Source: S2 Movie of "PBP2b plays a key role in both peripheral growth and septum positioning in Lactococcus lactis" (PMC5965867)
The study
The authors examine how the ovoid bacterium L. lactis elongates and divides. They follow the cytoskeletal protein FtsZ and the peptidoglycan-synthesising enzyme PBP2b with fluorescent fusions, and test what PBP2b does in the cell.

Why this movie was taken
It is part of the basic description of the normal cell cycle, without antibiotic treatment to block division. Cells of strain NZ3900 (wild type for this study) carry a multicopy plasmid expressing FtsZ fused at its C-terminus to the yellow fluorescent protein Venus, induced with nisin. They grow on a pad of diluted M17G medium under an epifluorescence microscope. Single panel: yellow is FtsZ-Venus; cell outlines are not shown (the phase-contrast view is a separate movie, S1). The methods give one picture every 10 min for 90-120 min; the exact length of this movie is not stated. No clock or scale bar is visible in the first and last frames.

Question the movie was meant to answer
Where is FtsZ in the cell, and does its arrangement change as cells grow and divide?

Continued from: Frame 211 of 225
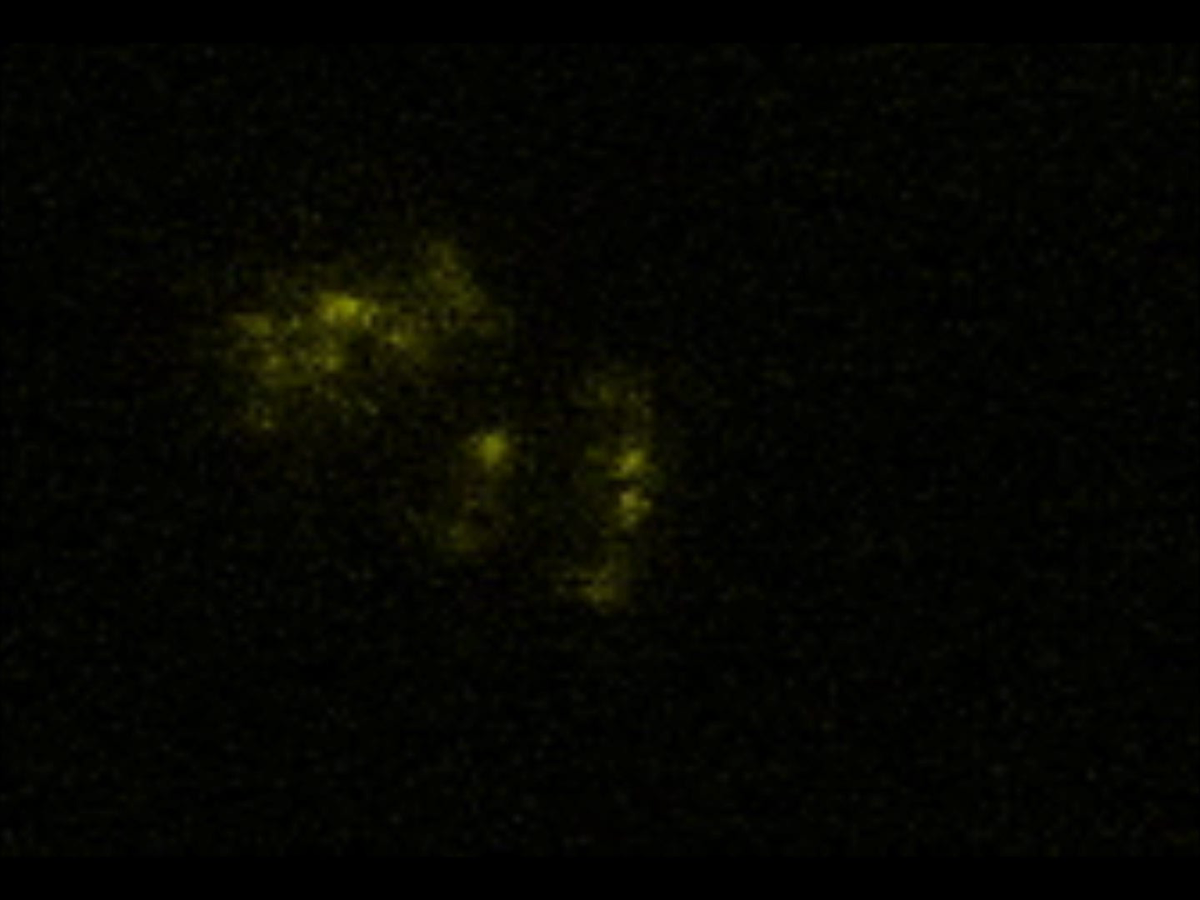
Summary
FtsZ marks where each lactococcus will divide, and it is reused each cycle, leaving the closing septum for the equators of the two daughters. The file holds 15 pictures, each shown for 15 frames. At the stated 10 min per picture they would span 140 min, longer than the 90-120 min in the methods, so real times stay approximate: 30 frames are two picture intervals, about 15-20 min.

Two cells each began with a narrow midcell FtsZ ring, which had broadened by frame 31. By frame 61 the band had resolved into a midcell ring and a young ring on one side. The young ring moved outward while the midcell ring narrowed (61-91), and a ring appeared on the other side by 91 in the brighter cell and by 106-121 in its neighbour. Septal FtsZ was gone by frame 136-151, leaving four daughters with one ring each. Sisters then pivoted apart, and one daughter of each cell came to lie side by side (151-181). The brighter cell's inner daughter repeated the switch: its ring narrowed (181), collapsed to a patch (196) and was replaced by two flanking bands (211). In the two side-by-side cells, which are not sisters, FtsZ spread into broad bands.

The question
FtsZ sits mainly in rings across the cell, at midcell or at future daughter equators, and its arrangement changes with the cycle. It passes from a narrow midcell ring (1-16) to a broad band (31), to a midcell ring plus one outward-moving ring (61-91), to a constricting septal ring with rings on both sides (106-121), then to one equatorial ring per daughter (151). A second switch follows in one cell (196-211).

The movie clearly shows that FtsZ redistributes. Alone it only partly answers how this relates to growth and division. The phase-contrast movie of the same cells (S1), matched to these pictures by cell angle and position, places the persistent ring at midcell, the clefts at the old rings and the new rings near daughter equators. It does not show when a septum seals. Sparse imaging hides how FtsZ moves, display contrast seems to differ between pictures, and the late signal is weak. Only two starting cells were followed, with plasmid-expressed fusion.

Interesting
1. FtsZ loads one daughter before the other (61-121, perhaps again from 181). The first to load was the outer daughter in one cell and the inner daughter in the other, which argues against a simple outer-pole rule; chromosome segregation or a one-sided tilt are alternatives. Confidence is moderate. Faster z-stacks with pole-age tracking and a nucleoid marker would test this.

2. FtsZ forms a broad band before separate rings (31-46), and apparently again in the side-by-side cells (181-211), while rings elsewhere in the field stay narrow until at least 196. The band could be spread filaments, a coil or unresolved rings. Confidence is moderate for the first case and low to moderate for the second, where local blur is possible. Super-resolution imaging of FtsZ fused at its native locus, with photobleaching to measure turnover, could separate these.

3. Sisters fall out of step. In each starting cell the daughter that gained its ring later was the further along in its next division by 196-211. Size at birth does not obviously explain it: the brighter cell's daughters were similar in length, and in the other cell the shorter one was ahead. Confidence is moderate that timing differs, low for the pattern with only two pairs. Tracking many lineages with outlines across nisin doses would test it.

